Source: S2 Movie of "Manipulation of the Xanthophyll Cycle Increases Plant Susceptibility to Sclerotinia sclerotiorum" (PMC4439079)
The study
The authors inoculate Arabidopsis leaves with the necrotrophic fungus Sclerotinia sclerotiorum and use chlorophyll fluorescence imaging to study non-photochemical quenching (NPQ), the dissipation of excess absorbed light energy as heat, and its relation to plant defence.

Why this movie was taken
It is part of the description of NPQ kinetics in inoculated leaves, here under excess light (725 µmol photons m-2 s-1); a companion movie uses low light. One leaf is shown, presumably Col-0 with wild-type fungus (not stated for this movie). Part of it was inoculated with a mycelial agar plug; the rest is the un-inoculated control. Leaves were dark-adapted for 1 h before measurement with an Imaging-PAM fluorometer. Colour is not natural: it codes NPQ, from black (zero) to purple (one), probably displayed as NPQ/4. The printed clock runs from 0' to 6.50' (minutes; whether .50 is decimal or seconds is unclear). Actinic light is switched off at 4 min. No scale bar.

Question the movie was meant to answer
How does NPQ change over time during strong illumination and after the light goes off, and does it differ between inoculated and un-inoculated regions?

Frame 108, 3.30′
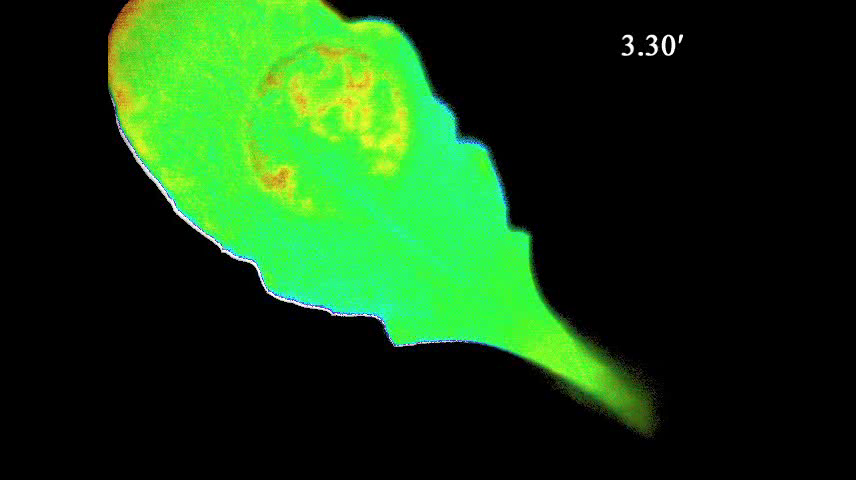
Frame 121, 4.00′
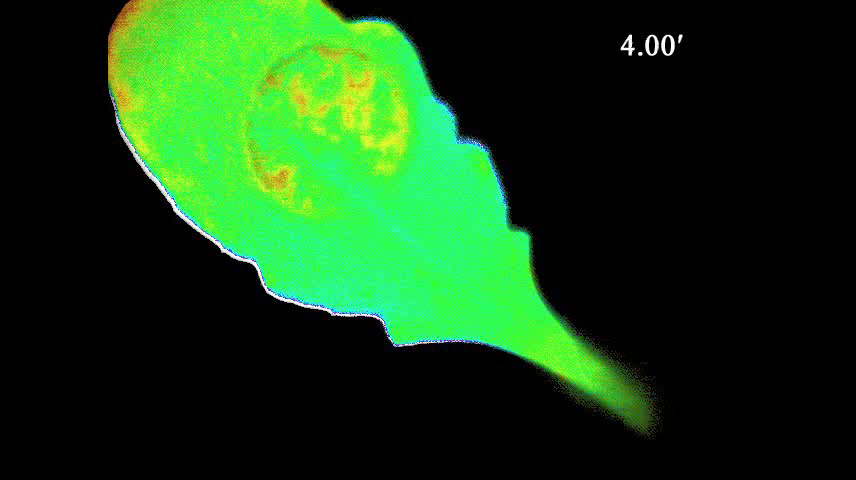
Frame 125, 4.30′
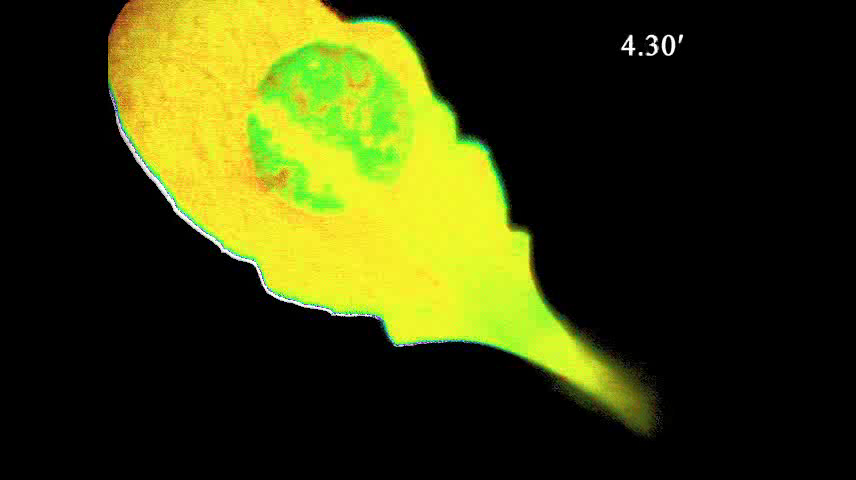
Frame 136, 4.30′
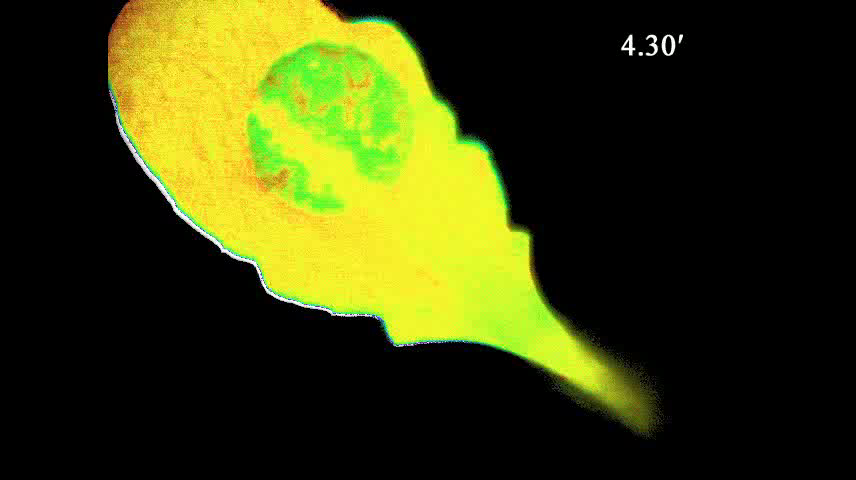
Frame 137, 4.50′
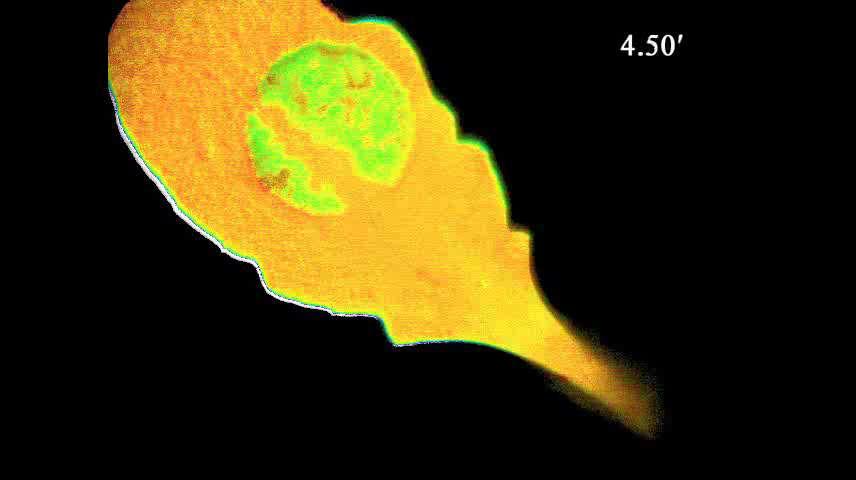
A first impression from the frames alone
Early-leading islands lose their higher NPQ at lights-off while their neighbours keep or gain NPQ. Seen: islands that led at 20′ and 40′ still read above their slow neighbours at 4.00′, but by 4.30′ the difference has gone or slightly reversed. Inference: cell groups a short distance apart have opposite responses to the same light-off step, so the lesion is a mosaic of physiological states, not a uniform dimming. Islands may be less colonised cells with working PsbS control, perhaps primed by stress, among cells whose quenching no longer follows the proton gradient. Uneven plug contact, such as air pockets, could create the same mosaic without cell-to-cell differences in resistance.

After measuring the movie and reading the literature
Fast-starting patches inside infection site relax faster
In one fungus-treated leaf, all seven small patches that switched on heat dissipation early also lost a larger share of it in the first half minute of darkness than the tissue around them, which relaxed only slightly and did not gain any.

First, what is missing: no raw fluorescence, Fv/Fm image, stain, contact photograph or patch-level mutant-plug movie exists for this leaf, so the cause of the pattern is untested.

When strong light reaches a leaf, it sheds excess energy as heat, and most of that protection vanishes within a minute of darkness. The movie follows this in a leaf carrying a fungal plug. The first reader saw patches in the plug site that led early and seemed to lose their lead at lights-off while neighbours held or gained.

The patches are real. Colours were turned into NPQ with the paper's bar, and un-inoculated tissue then follows the published control curve. Seven islands, selected from the first 40 s, lead their rings at 4 min by 0.28. In the first dark image 7 of 7 lose a larger share than their own ring (9-20% against 5-9%). But 6 of 7 still lead, by 0.15 on average over all seven; the mean lead is near zero from 330 s and at 410 s 2 of 7 still lead. No ring gains; all fall by 0.06-0.11. 'Opposite responses' therefore fails here, and so does the stated refuter, equal fractions.

The simplest reading is a difference in amount: islands hold more quickly reversible quenching (0.64) than rings (0.34), and less than un-inoculated leaf (1.17), and here both end near 0.87, above un-inoculated leaf at 0.57. Islands rise faster than un-inoculated leaf, so they look affected rather than escaped. They resemble the site's early margin most, though that match is partly circular and the margin relaxes more (31% against 15%). That islands are less damaged 'leading edge' patches is inferred.

The low-light movie, another leaf, repeats the link: 3 of 3 islands fall while slow neighbours rise 0.05-0.08, and 2 of 3 are overtaken by 270 s. This speaks partly for the first reader, and against a shared end level, because slow tissue ends higher. Since slow tissue was already climbing in the light and then stays flat, missing relaxation is as good an account as an opposite response; the paper's DTT and DCMU curves also creep upward in the dark. The rise is nearly absent in a third lobe.

The source paper shows this leaf in Fig 2B, says sites were uneven and suggests contact, but in the parts I saw plots only averages. New is only the patch-level split, in two leaves. Raw Fm' with Fv/Fm per patch, and sterile or oxalate-deficient plugs, would decide between damage and contact.

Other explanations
1. Uneven plug contact as the upstream cause (about 60%; compatible with the above, it would set the dose). For: the authors suggest 'contact spot variances on the uneven foliage'; blotchy sites also in S1, S3 and S5 Fig. Against: contact was never imaged, so untested.

2. Optical mixture of healthy and affected cells within a patch or through leaf depth (about 20%). For: islands lie between both during relaxation. Against: island mean exceeds both at 20-40 s and a linear mixture misfits by +0.14 at 40-60 s and -0.12 at 240 s. Weak test: NPQ values do not add linearly.

3. Opposite responses of neighbouring patches. High light: 0 of 7 rings gain (about 5%). Low light: 3 of 3 slow neighbourhoods rise 0.05-0.08, 8.7% of that lobe by more than 0.1. This counts for the first reader's idea. But slow tissue was already rising in the light (+0.10 from 210 to 240 s) and is flat after 250 s, so missing relaxation explains it as well; a true opposite response in low light about 15%. The paper's DTT and DCMU curves, with NPQ suppressed, also creep up in the dark.

4. Resistance islands with primed PsbS control (about 5%): untested. npq4 and npq1 curves show that infection-linked NPQ needs PsbS and VDE, but say nothing of islands.

5. Display, compression or movement artefact (about 5%): held images, fixed pattern, no masking, agreement with Fig 2E and the repeat in S3 speak against it; no raw data to exclude it.

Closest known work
PMC4439079 (source, opened), nearest: same leaf; reports patchiness, edge against centre, and slower relaxation of the site average. What is left as new is only the split of induction and relaxation between islands and neighbours inside one site.
PMC8707847 (passages opened): virus-infected tobacco; NPQ induction dynamics separate infected from healthy areas better than steady state; no within-site patches or lights-off step in the passages read.
PMC6381734 (passages opened): Botrytis on ice plant; argues that averaging hides lesion heterogeneity and tracks registered transects over hours with Y(NO), Y(NPQ), Fv/Fm; no dark relaxation of patches in the passages read.
PMC8395102 (passages opened): Alternaria lesions with lower NPQ and visible green rings; different scale and meaning.
PMC5727089 (search abstract only): kinetic NPQ components in Arabidopsis, no infection.
Six searches of titles and abstracts of open papers gave no exact match; older closed literature was not reachable.

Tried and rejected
Opposite signs at lights-off in high light: rejected, 0 of 7 rings gain. Lead gone by 4.30': rejected, 6 of 7 still lead. Islands as untouched healthy leaf: unlikely, they rise faster (6 of 7 at 20 s) but peak lower and keep a higher remainder. A remainder common to all patches: holds roughly for islands and rings in high light, fails in S3. Registration at 4.30' (80 px) is meaningless (contrast inverts). A distal control box fell on black background and was dropped. The first lesion mask was cut at the top and redrawn. A strip in S3 on the leaf edge was ignored. The S3 rise is not general: it covers 33% and 47% of pixels in two lobes but 2% in a third.

